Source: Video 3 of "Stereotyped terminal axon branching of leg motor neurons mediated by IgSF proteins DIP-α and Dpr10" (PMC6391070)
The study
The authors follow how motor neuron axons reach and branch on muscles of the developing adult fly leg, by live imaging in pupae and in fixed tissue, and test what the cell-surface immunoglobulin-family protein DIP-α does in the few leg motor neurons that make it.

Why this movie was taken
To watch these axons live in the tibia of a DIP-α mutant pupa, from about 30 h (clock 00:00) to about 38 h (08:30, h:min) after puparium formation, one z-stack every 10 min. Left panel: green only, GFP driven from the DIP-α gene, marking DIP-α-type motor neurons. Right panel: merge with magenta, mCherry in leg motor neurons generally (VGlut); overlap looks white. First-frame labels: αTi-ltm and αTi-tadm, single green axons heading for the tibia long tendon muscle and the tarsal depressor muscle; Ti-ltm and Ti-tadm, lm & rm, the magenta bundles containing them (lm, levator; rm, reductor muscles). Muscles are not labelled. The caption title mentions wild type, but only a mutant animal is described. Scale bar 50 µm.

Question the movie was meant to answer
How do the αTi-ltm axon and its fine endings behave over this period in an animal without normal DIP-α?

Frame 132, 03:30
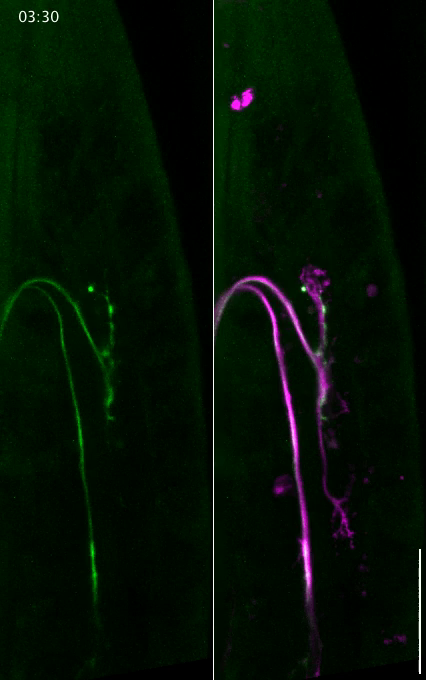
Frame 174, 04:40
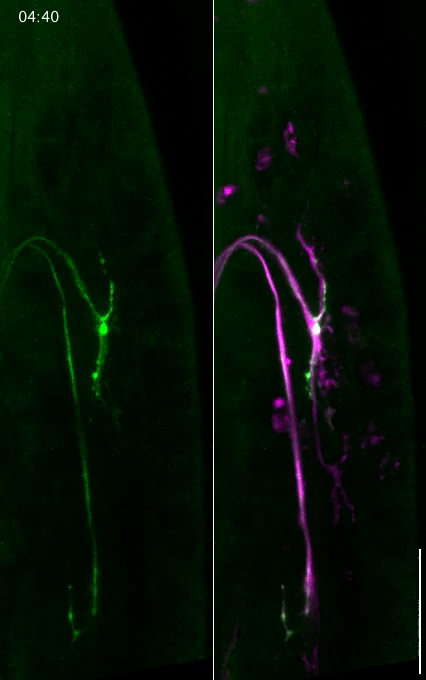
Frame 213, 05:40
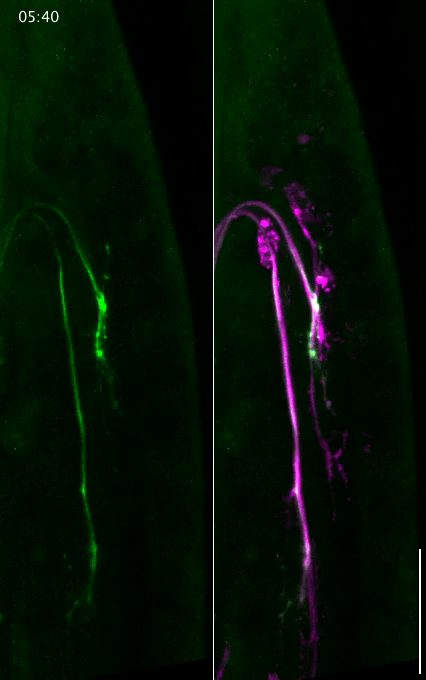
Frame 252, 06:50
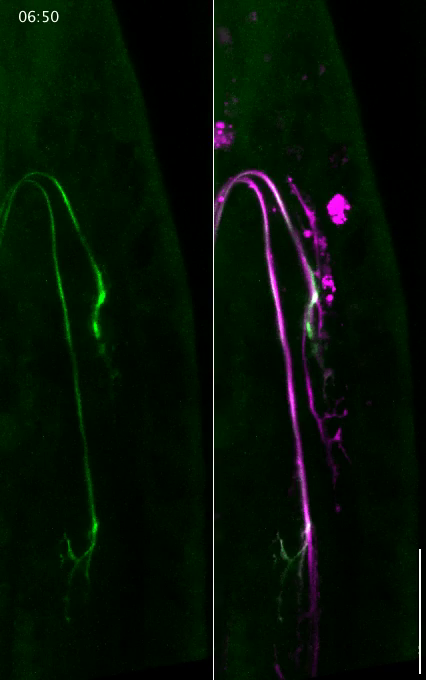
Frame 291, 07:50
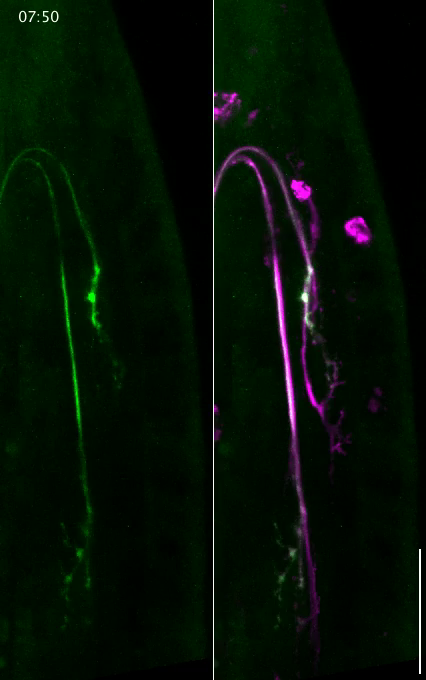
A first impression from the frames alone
The αTi-ltm core may stay fixed in the leg while the split slides past it. Measured from the split, the GFP pool seems to move from the split into the second arm between about 04:00 and 05:40, which the notes read as transport inside the axon. Judged against the leg outline on the contact sheets, the distal swelling of the core stays within roughly 10 µm from about 05:10 to 07:30, while the split keeps moving proximally. Part of the 'transfer' and the 25-30 µm core length could therefore come from a tissue-anchored point with the trunk pulled away from it. If so, the mutant axon has a real local attachment and may lack a later step such as branch growth. Positions are rough readings from small images.

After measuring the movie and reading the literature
Mutant axon's far end drifts with leg tissue
In one fly pupa lacking DIP-α, the bright end of a leg motor axon drifts late in the movie at about the pace of the leg tissue beside it while the axon's fork is drawn somewhat faster towards the knee, which fits ordinary leg extension towing the nerve and does not prove an attachment.

The tests that would show attachment, with labelled muscle, 3D tracking or a photoconverted core, cannot be run on these files, and the earlier half of the sighting came out against a fixed core.

During leg extension the knee end of the pupal leg pulls away from the tibia, and nerves crossing the knee must lengthen. The first reader suspected that the bright core of the mutant αTi-ltm axon stays put in the leg while the fork of its nerve slides past.

The outline used by the reader is not a tissue marker: folds and dark fibres slide proximally inside it. I followed that texture. From 05:10 to 07:30 the core's end moved only 5 µm by hand reading, at 2.8±0.8 µm/h, against 3.5-5.4 for nearby right-flank tissue and 6.7±0.3 for the split. Automated readings over the same window were faster, 5.5-6.6 µm/h. Both methods agree only from 05:40, at about 4 µm/h, which is tissue speed, and even there the automated value lies about 1.5 standard errors from the split. Before 05:10 the end and split travel together by hand reading.

GFP does shift distally relative to the split. The share beyond it averages about 0.45 before 05:10 and 0.61 after, largely through one step between adjacent time points in which the split did not move and the core brightened sharply. Sliding cannot explain that step; redistribution inside the axon or a focus change can. The pool as a whole is not fixed in tissue either, so at most the distal end is.

Repeats are poor: 1 of 1 mutant movies with enough late leg movement supports the match, 0 of 2 mutants show a fixed end early, and 0 of 1 control does. The second mutant agrees only once its leg has nearly stopped; earlier its tip advances relative to tissue. In the control, the branch point outruns tissue and the tip lags it. A distal mCherry arm in this same mutant leg drifts at about tissue speed by eye, so nothing marks the behaviour as special to the mutant axon.

The best account is towing of an axon still in contact with tibia muscle; contact and cause are inferred, and passive embedding is not excluded. The paper already says that axons keep muscle connections while elongating, that the bundle splits in sequence, and that the mutant axon reaches Dpr10-rich muscle at 35 h; Fig 7C draws it. Stretch of pupal neurites by moving tissue is also known. What remains is a rough speed measurement in one animal.

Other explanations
(a) Passive embedding: the end merely moves with surrounding tissue without specific adhesion; about 20%, not separable here. (b) Distal growth of the end partly cancelling towing; about 10%; video 5's tip does advance relative to tissue early. (c) End not tissue-following at all, hand-reading bias; about 10%, given a check. (d) Redistribution of GFP from split into the arm, which can coexist with any of these: not excluded. The far share rises from about 0.45 to 0.61, mostly in one 10 min step that split movement cannot cause; a focus or projection change is an equal alternative because brightness nearly doubled in that step. (e) Unzipping of the bundle shifts the split landmark without moving any one axon; the paper describes sequential splitting. (f) Rigid stage drift cannot explain the relative motion, since tissue speed differs from left to right.

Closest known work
Nearest opened: PMC6391070 (source): same axons; maintained muscle contact during extension stated in words. Left as new: only rough tissue-frame speeds for one mutant axon. PMC9856751 (passages opened): moving Drosophila pupal tissue stretches sensory dendrites, with landmarks tracked; same mechanical source, different neuron and outcome (tearing). PMC4547500 (passages opened): an experimental study whose introduction states that axons grow in step with body expansion by stretch; different system. Abstract openings only: PMC5561127, zebrafish olfactory cell bodies move away from axon tips attached to the brain, the same principle with a different moving part; PMC5108592, R8 growth cones reach the target without Netrin/Frazzled but do not remain attached, separating arrival from attachment; PMC6391064, larval DIP-α/Dpr10 branch loss.

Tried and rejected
Automatic split detection by trunk line fitting: unreliable, replaced by hand readings on gridded zooms. Leg outline as reference: texture slides inside it. A tissue-fixed GFP pool: its centroid moves -5.0±1.4 µm/h (03:40-05:10) and -2.2±0.8 (05:10-07:30) in a tissue frame built from fixed mean rates, and has no slope in the split frame within either window. Strict-threshold core ends: too noisy. My first reading that GFP shows no net shift was wrong: window slopes hid a step between t30 and t31.

